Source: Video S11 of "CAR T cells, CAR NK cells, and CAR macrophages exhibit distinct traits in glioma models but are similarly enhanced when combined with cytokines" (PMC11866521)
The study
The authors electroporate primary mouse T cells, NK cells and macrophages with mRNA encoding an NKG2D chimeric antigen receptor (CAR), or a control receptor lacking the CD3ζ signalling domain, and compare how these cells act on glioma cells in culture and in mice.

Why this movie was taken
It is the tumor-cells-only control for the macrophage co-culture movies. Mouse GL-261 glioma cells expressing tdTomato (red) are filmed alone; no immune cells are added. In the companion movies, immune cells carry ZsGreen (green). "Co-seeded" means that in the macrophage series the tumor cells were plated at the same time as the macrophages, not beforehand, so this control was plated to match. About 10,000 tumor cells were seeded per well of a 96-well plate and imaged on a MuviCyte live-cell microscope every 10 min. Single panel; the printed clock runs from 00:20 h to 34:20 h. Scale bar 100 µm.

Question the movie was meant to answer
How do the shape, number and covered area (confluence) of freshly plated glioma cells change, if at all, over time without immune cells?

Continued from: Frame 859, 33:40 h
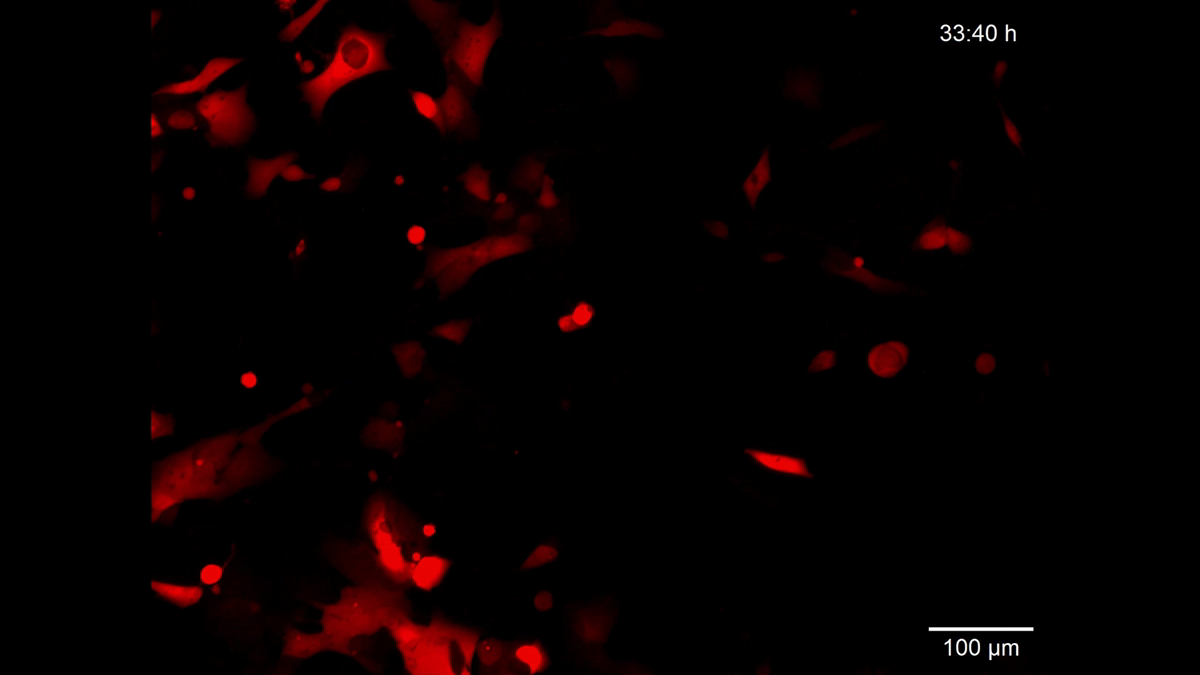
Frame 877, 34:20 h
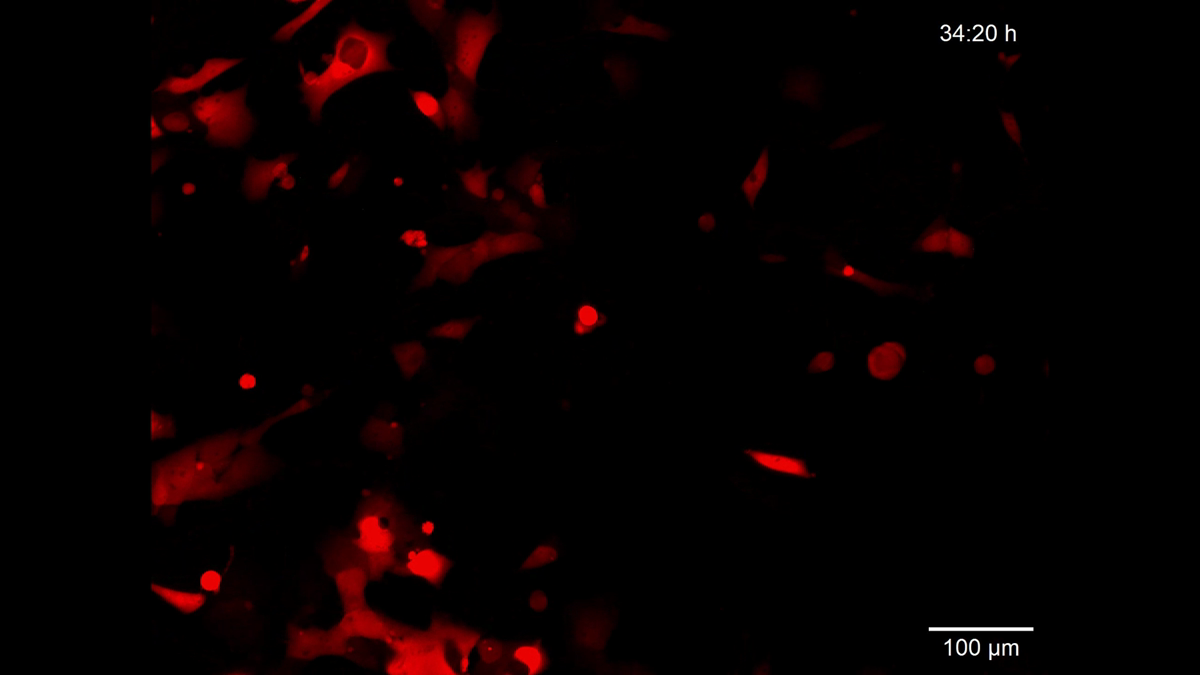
The glioma cells end the movie still contracting, respreading and perhaps dividing. The upper left-centre cell that rounded at 33:10 h stays a sphere for about 40 min, lengthens at 34:00 h, looks two-lobed at 34:10 h and is a cluster of several small lobes by 34:20 h. Cytokinesis with strong blebbing and apoptotic fragmentation both fit, and the movie stops before respreading could decide. At right, the paired wedges stay flattened along their seam, as daughters or two overlapping cells would.

In the lower centre, the bright column becomes a compact body beside a small dark space, while between 34:00 and 34:10 h a wide gap opens in the sheet below, leaving a thick process reaching toward it. This speed suggests myosin contraction between retained adhesions more than new protrusion. The central cell swings over its partner, still poorly anchored.

Over 34 h without immune cells, round cells became spread, motile cells, often reversibly. Covered area rose about threefold, from 3.3% to nearly 11% of the field, and total tdTomato rose almost as much, so growth in labelled cell material probably contributed as well as flattening. Several divisions are likely, but overlap and drift prevent a reliable count. Rounding, blebbing or retraction alone therefore cannot indicate CAR killing.

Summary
GL-261 cells plated alone had to rebuild adhesions before they could spread, move and divide. At 00:20 h nearly all were round. First shape changes came at about 01:20–02:00 h and polarised spindles by 08:00 h, as expected when integrin adhesion and actin protrusion overcome cortical tension. By 10:50 h a spindle had retracted its rear and travelled about 100 µm.

Recovery was unsynchronised and reversible. One cell first spread at about 18 h, others rounded or blebbed, and one that had looked fragmented had respread by 17:40 h. Several cells probably divided. Four were single spheres before becoming two bodies (08:00, 11:30, 21:20 and 26:30 h), and the fullest sequence ran from rounding at 28:10–28:20 h, through two bodies at 28:50 h, to respreading at 29:30 h. Two early pairs first looked like one cell and pulled apart only 6–9 h later (14:20 and 20:30 h).

By 34:20 h spread cells formed sheets toward the left and bottom, while the right side stayed sparse. Adhesion turnover drove the most visible changes, with growth and division behind them.

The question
Largely answered. Shape changes clearly: about two-thirds of separable bodies are round at 00:20 h and about a quarter at 34:20 h, the rest being spindles, branched cells and sheets. Covered area rises about threefold, from 3.3% to 10.7% of the field, with no lasting fall; confluence is still low. The rise is similar when field drift is followed. Total tdTomato rises 2.7-fold, which flattening alone should not produce, so growth, division, reporter build-up or arrivals probably add to it (clipping of the brightest round cells slightly exaggerates this). Number is unresolved: separable bodies stay near 45–60, but overlap, sheets, drift and edge crossing hide any increase. Tumor cells alone do not clear themselves, yet rounding and blebbing occur without immune cells. In the single companion fields, tumor area rose about 3.4-fold with mock, 2.7-fold with CARΔ(CD3ζ) and 2.3-fold with CAR macrophages. That order would suit a CAR effect, but one field each, with different starting density, cannot establish it.

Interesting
1. Daughters seem to separate late. The cells that became two bodies at 08:00 and 11:30 h respread as one spindle, then stretched to a thread and parted at 14:20 and 20:30 h. Weak adhesion may stall abscission until traction breaks the bridge, as in re-plated fibroblasts (PMC5823655); a failed division torn apart later is the alternative. I am fairly confident of the tracking, less of the cause. Nuclear and midbody (CEP55) reporters on laminin versus poly-lysine would test it.

2. Large dark spaces recur, in an upper-left cell (13:10, 19:30, 28:40 h), the lower-centre ring cell, and a lower sheet where a labelled round body lay inside a ringed space (26:00–27:40 h), later empty. They could be macropinocytic vacuoles or cell-in-cell engulfment; tdTomato exclusion from nuclei could explain some. I am confident the spaces exist, unsure of their identity. Fluorescent dextran, membrane and nuclear dyes with confocal stacks would test this.

3. Blebbing and rounding often reverse, as in the lobed cell that respread by 17:40 h. This could be cortical contraction under weak adhesion. I am moderately confident, since identity was tracked through crowding. A caspase-3/7 reporter with annexin V, plus laminin coating or a ROCK inhibitor, would separate it from apoptosis.

